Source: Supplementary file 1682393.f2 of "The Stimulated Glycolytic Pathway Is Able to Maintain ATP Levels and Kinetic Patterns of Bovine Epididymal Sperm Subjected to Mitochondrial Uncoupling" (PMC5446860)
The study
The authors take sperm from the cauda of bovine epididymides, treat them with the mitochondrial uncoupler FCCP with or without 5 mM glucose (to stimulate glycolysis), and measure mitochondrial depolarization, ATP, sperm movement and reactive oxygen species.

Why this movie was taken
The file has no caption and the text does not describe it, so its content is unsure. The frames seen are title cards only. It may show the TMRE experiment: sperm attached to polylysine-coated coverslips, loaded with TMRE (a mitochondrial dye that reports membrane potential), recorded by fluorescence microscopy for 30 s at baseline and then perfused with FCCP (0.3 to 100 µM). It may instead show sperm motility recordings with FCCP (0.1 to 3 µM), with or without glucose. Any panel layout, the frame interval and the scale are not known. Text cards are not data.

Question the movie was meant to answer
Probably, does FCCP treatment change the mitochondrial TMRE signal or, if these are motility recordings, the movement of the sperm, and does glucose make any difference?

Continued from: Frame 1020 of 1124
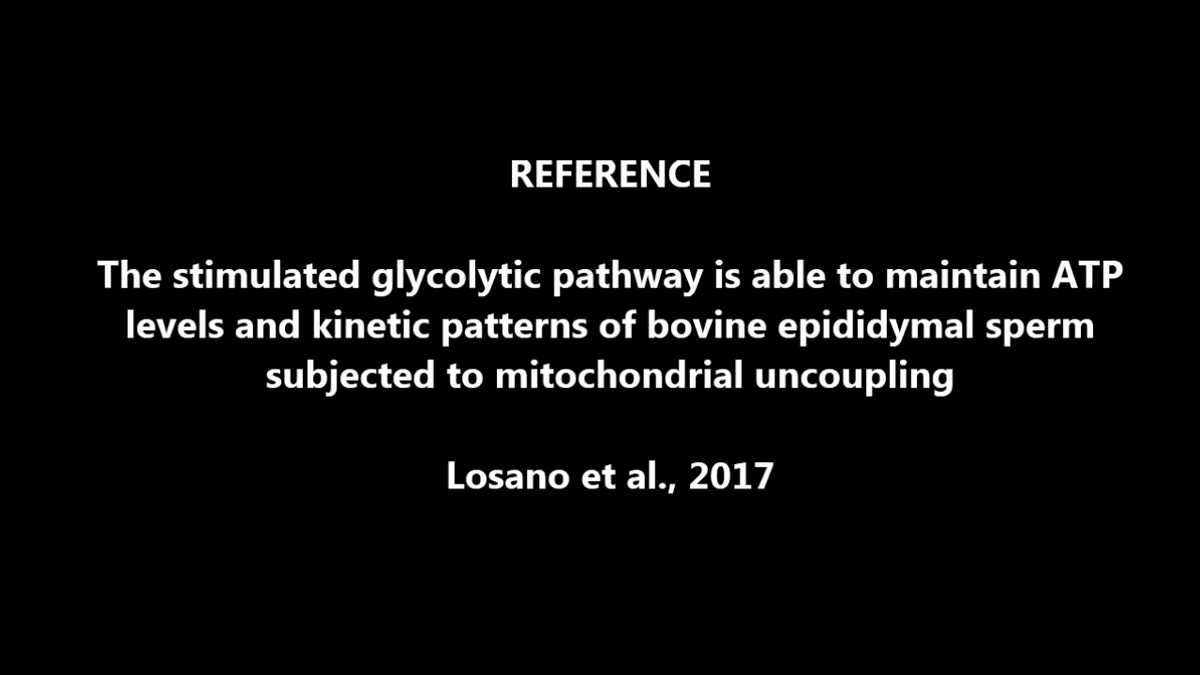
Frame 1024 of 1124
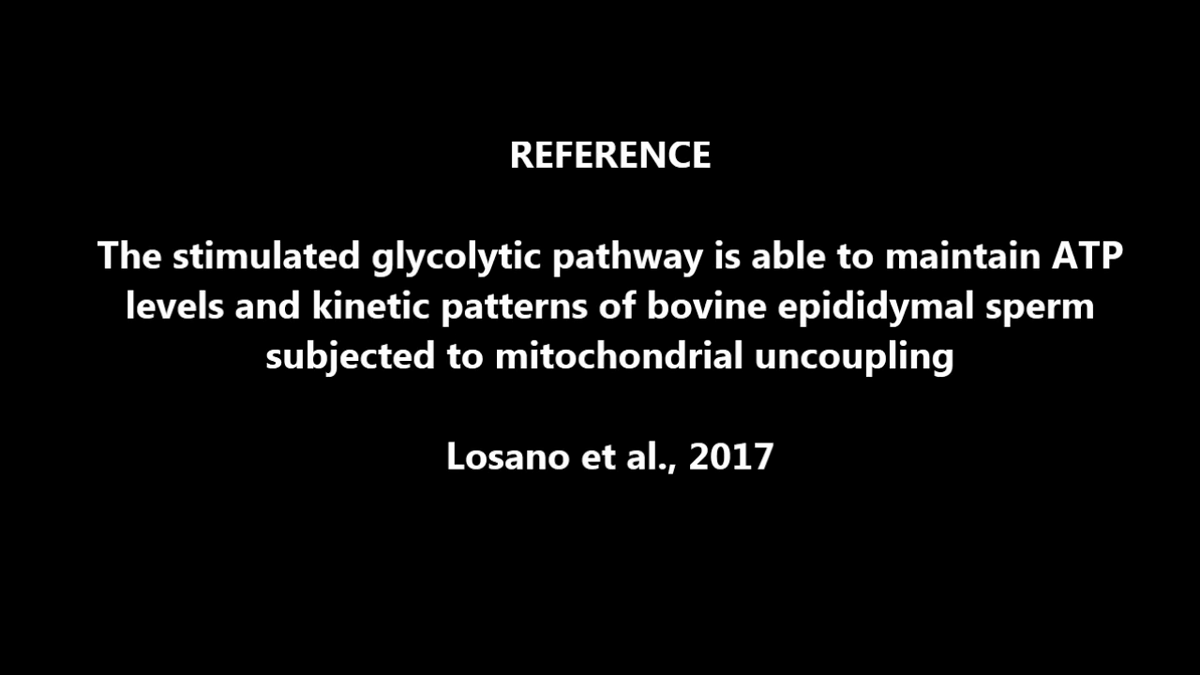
The sperm are still not in view: the same reference text scrolls on with no cells behind it, so this interval shows nothing of their midpiece membrane potential, ATP supply or flagellar beating. Whether glucose-fuelled glycolysis keeps the dyneins of FCCP-treated sperm supplied remains the authors' stated conclusion, which these frames neither support nor weaken.

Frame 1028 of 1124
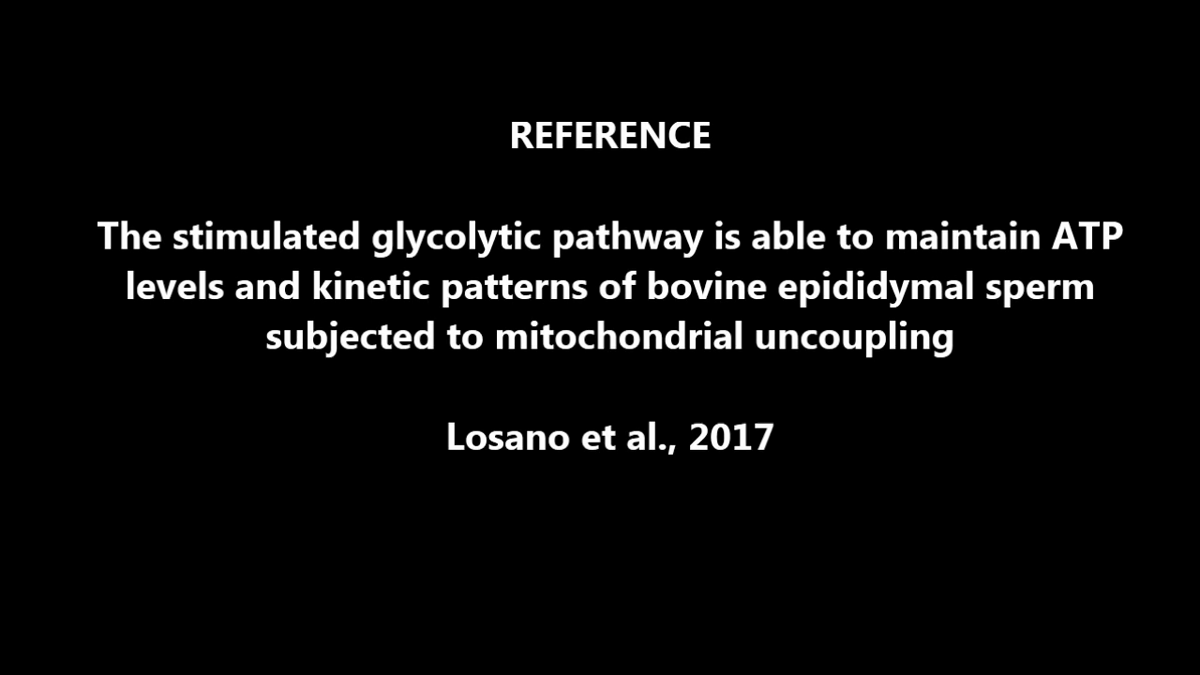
The sperm are still out of view, with only the same reference text scrolling on, so this interval gives no reading of midpiece membrane potential, ATP supply or flagellar beating. Whether glycolytic ATP keeps FCCP-treated sperm moving remains the authors' stated conclusion, which nothing filmed here supports or weakens.

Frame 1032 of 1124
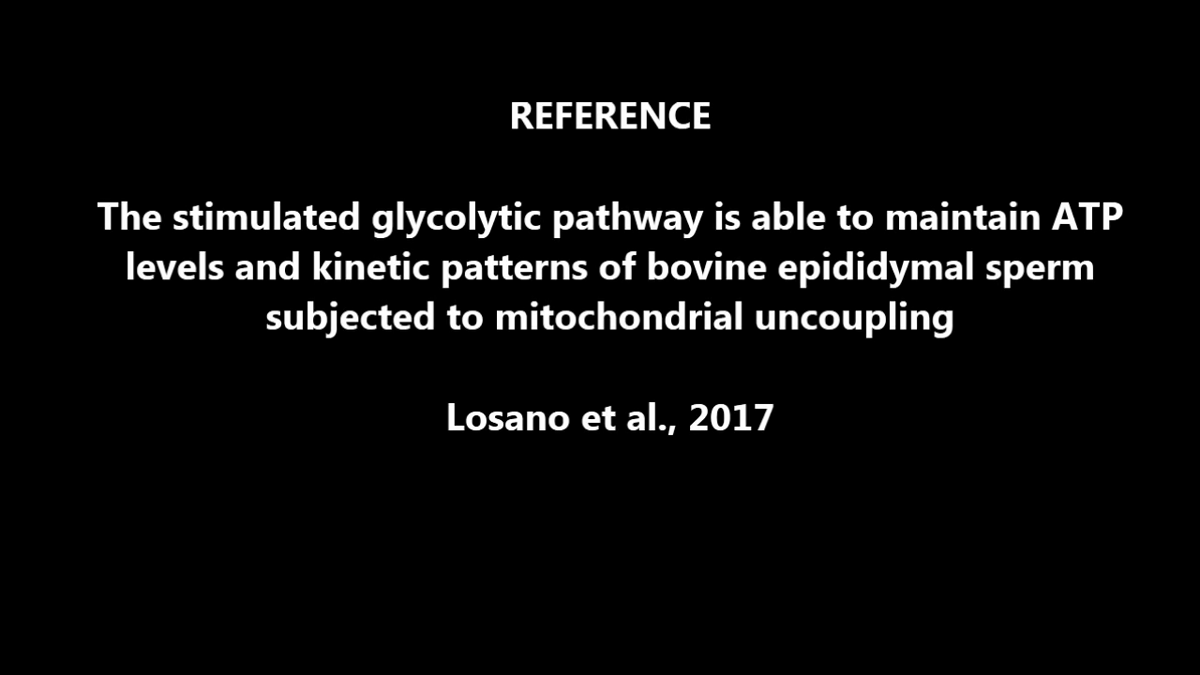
The sperm are still not in view: the same reference text scrolls on with no cells behind it, so this interval shows nothing of their midpiece membrane potential, ATP supply or flagellar beating. Whether glycolytic ATP keeps FCCP-treated sperm moving remains the authors' stated conclusion, neither supported nor weakened by these frames.

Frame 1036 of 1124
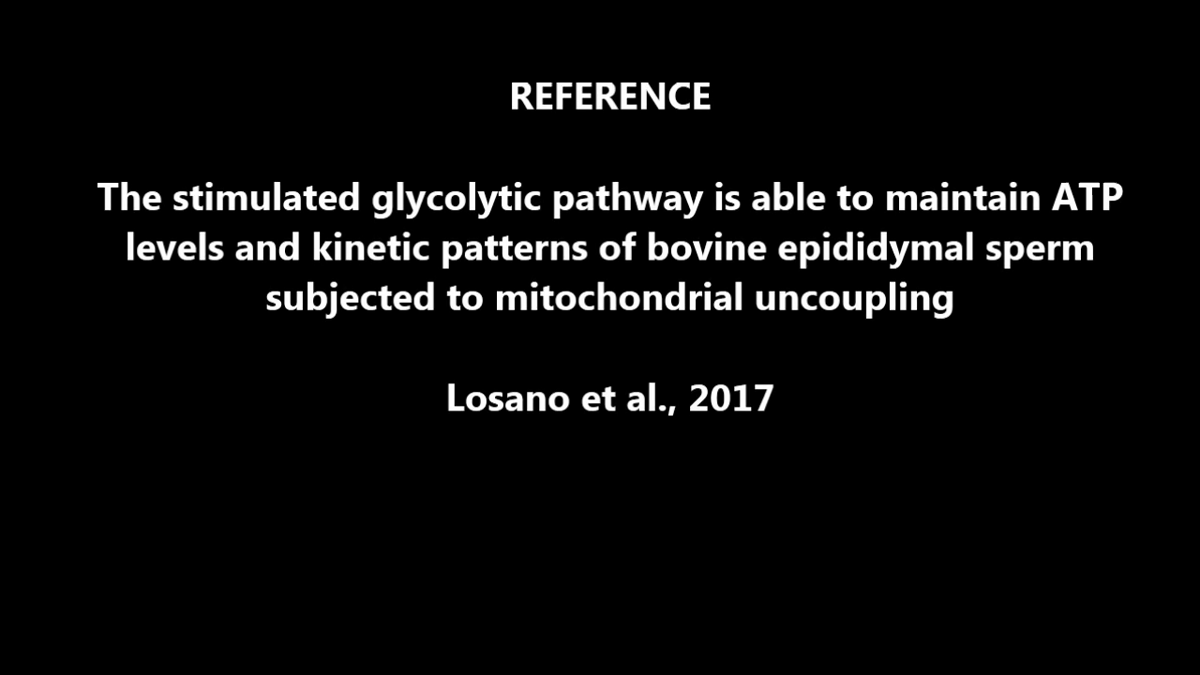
The sperm are still out of view, with only the same reference text scrolling on, so this interval shows nothing of their midpiece membrane potential, ATP supply or flagellar beating. Whether glucose-fuelled glycolysis keeps FCCP-treated sperm moving remains the authors' stated conclusion, and these frames neither support nor weaken it.

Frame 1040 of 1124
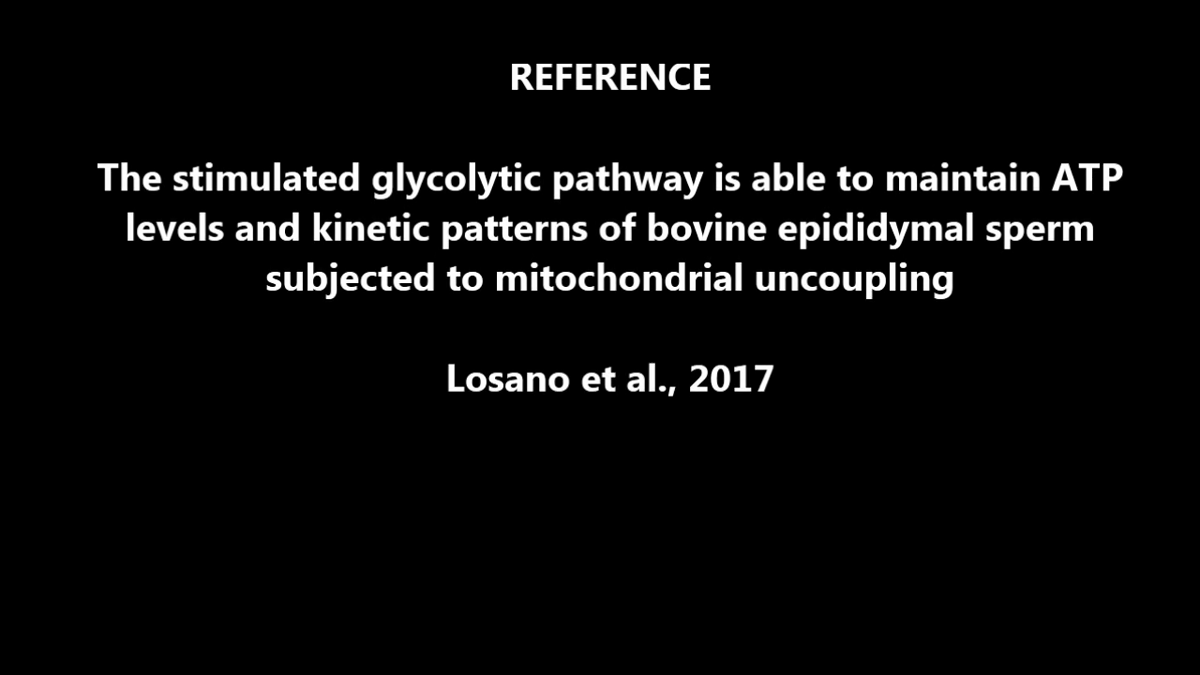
The sperm are still not in view: the same reference text scrolls on with no cells behind it, so this interval shows nothing of their midpiece membrane potential, ATP supply or flagellar beating. Whether glycolytic ATP can keep FCCP-treated sperm moving remains the authors' stated conclusion, neither supported nor weakened by these frames.

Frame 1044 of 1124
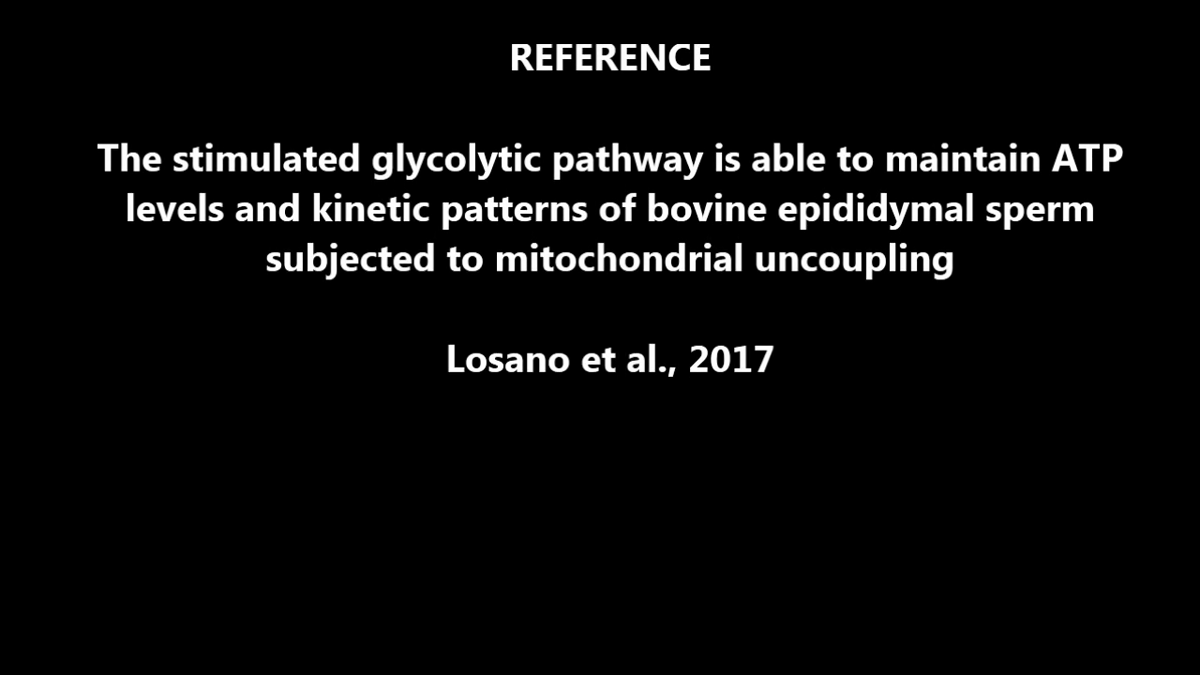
The sperm remain out of view, with only the same reference text scrolling on, so this interval gives no reading of midpiece membrane potential, ATP supply or flagellar beating. Whether glucose-fuelled glycolysis keeps FCCP-treated sperm moving is still the authors' stated conclusion, neither supported nor weakened by these frames.

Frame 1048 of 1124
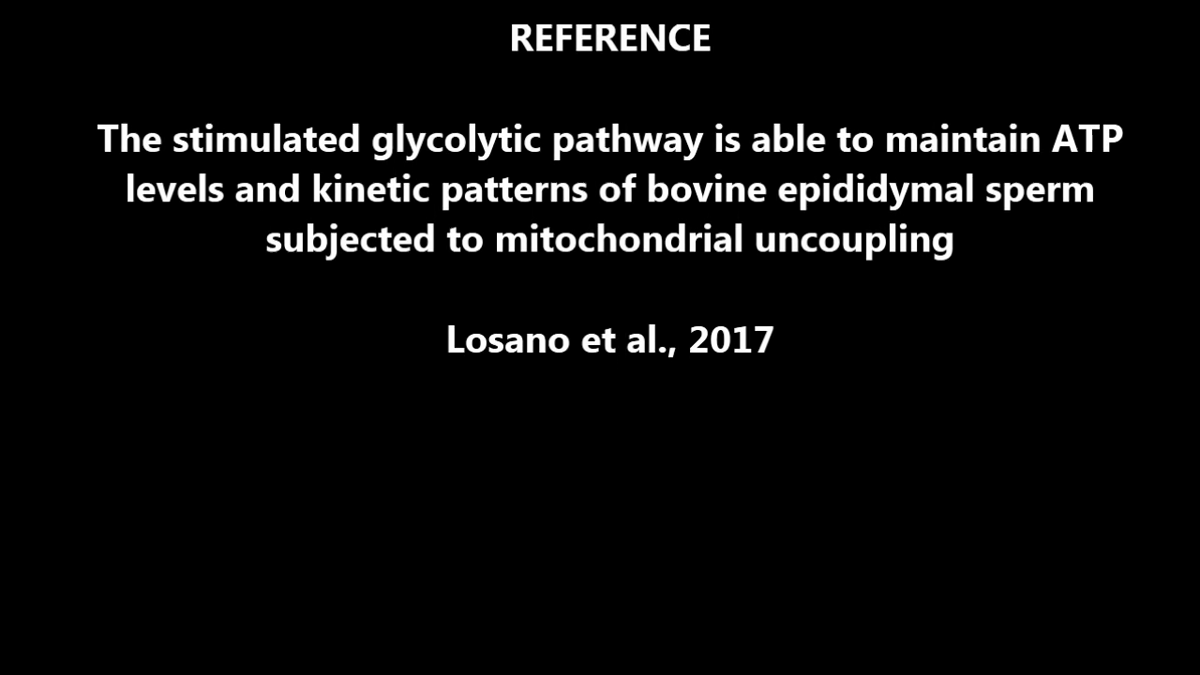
The sperm are still not in view: the same reference text scrolls on with no cells behind it, so this interval shows nothing of their midpiece membrane potential, ATP supply or flagellar beating. Whether glycolytic ATP keeps FCCP-treated sperm moving remains the authors' stated conclusion, which these frames neither support nor weaken.

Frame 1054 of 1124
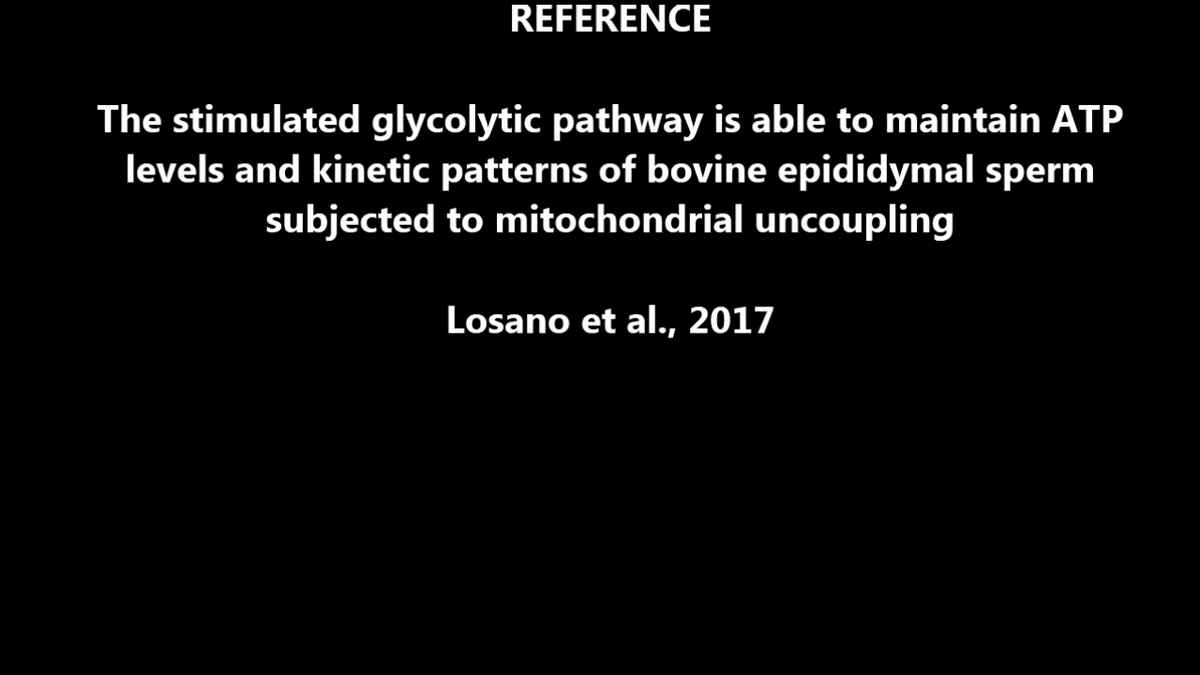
The sperm are still out of view, with only the same reference text scrolling on, so this interval gives no reading of midpiece membrane potential, ATP supply or flagellar beating. Whether glucose-fuelled glycolysis keeps FCCP-treated sperm moving remains the authors' stated conclusion, which these frames neither support nor weaken.

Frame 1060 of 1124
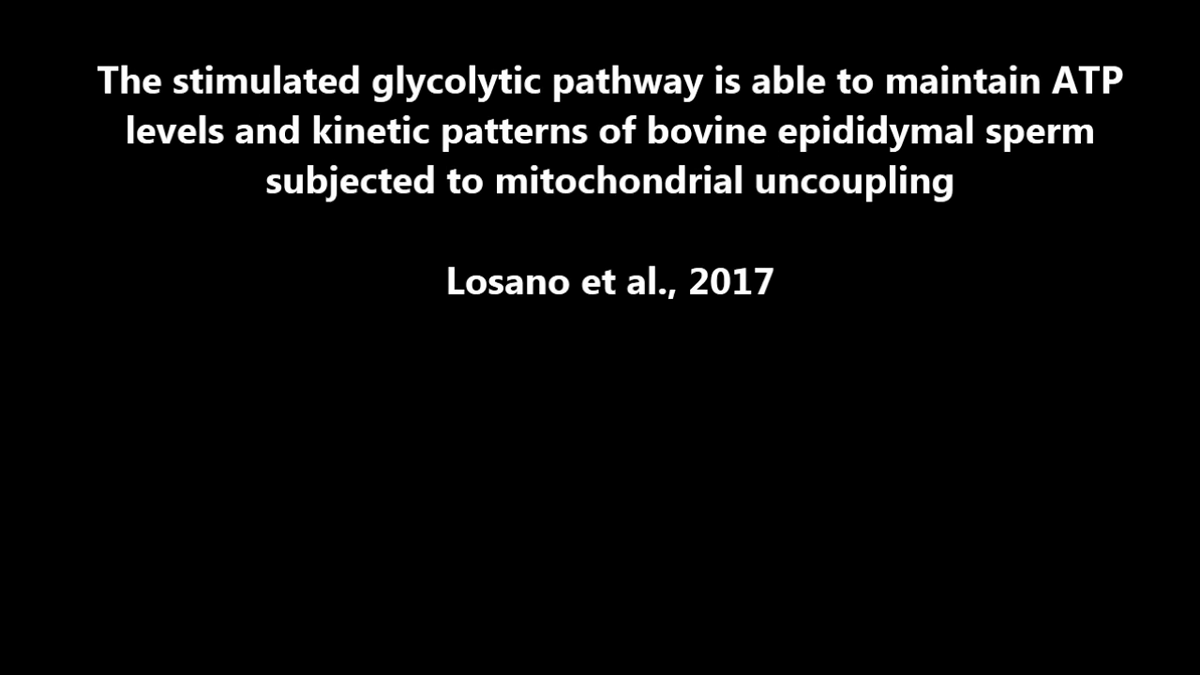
The sperm are still not in view: the same reference text scrolls on with no cells behind it, so this interval shows nothing of their midpiece membrane potential, ATP supply or flagellar beating. Whether glycolytic ATP keeps FCCP-treated sperm moving remains the authors' stated conclusion, neither supported nor weakened by these frames.

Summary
Bovine epididymal sperm fuel flagellar beating with ATP, which axonemal dyneins burn to bend the tail. From other work on mammalian sperm, midpiece mitochondria make ATP using a proton gradient, while glycolytic enzymes tethered in the principal piece can make it close to the distal dyneins (PMC8145012). FCCP lets protons leak back across the inner mitochondrial membrane, removing the drive for ATP synthase and possibly making it run backwards.

The movie shows the mitochondrial half of this. Under the title mitochondrial depolarization, three recordings at 10, 30 and 60 µM FCCP follow sperm labelled probably with TMRE. By their clocks they last about 60, 72 and 109 s. The dye starts concentrated in the midpiece and stays nearly steady for about 24, 27 and 37 s, then falls, presumably as FCCP arrives, although its arrival is not marked. The midpiece loses half its displayed signal about 25 s after the fall begins at 10 µM and after about 8 or 9 s at 30 and 60 µM. It ends near 40%, 20% and 5% of its start. At 10 µM two heads brighten as the midpieces fade, so dye appears to be redistributing within those cells. The same two sperm narrow their beat to almost nothing. The scrolling reference card from before frame 972 to the end shows no cells.

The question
FCCP does change the mitochondrial signal: midpieces depolarize within seconds to tens of seconds at all three doses. The preceding plateau argues against bleaching. Focus drifts at 30 µM, dimming the heads for a while, but the midpieces stay pale when the heads return, so defocus does not explain the loss. More dye is lost at higher dose, but these are single fields on a pseudocolour scale, from two different days and without a vehicle control, so the movie gives a consistent order and not a dose-response curve.

Beating is only seen incidentally in tethered cells. At 10 µM the arcs of two sperm fall from about 40° and 57° to 16° and 19°. The movie names no glucose condition, so it cannot say whether glucose makes a difference; the card's statement that glycolysis maintains ATP and kinetic patterns remains the authors' claim.

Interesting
First, beating and membrane potential do not fall in step. At 10 µM, one sperm's fan collapses within a few seconds, near 25 s, when its total midpiece TMRE has barely changed. At 30 µM, another sperm still sweeps a narrower arc about half a minute after its midpiece began to fade. The first may mean that dyneins respond to acidification, to the perfusion or to a fast drop in ATP before the dye has had time to leave; the second may mean glycolytic or stored ATP, or residual potential, keeps some beating going. With so few cells this is a lead, with low confidence. Recording TMRE and flagellar waveform in the same cells, with vehicle perfusion as control and with and without glucose, would test it; blocking glycolysis should then stop the remaining beating, and oligomycin would show whether reversed ATP synthase drains ATP.

Second, the rise of dye in the 10 µM heads is not seen in the measured heads at 30 or 60 µM. Dye may leave those cells faster because high FCCP also depolarizes the plasma membrane, or focus and different starting conditions may hide it; this is a guess. A plasma membrane potential dye or a more mitochondrion-selective uncoupler would separate these. Measuring intracellular pH with beat frequency, and giving demembranated sperm fixed ATP at different pH values, would separate an acid effect on dyneins from a lack of ATP.

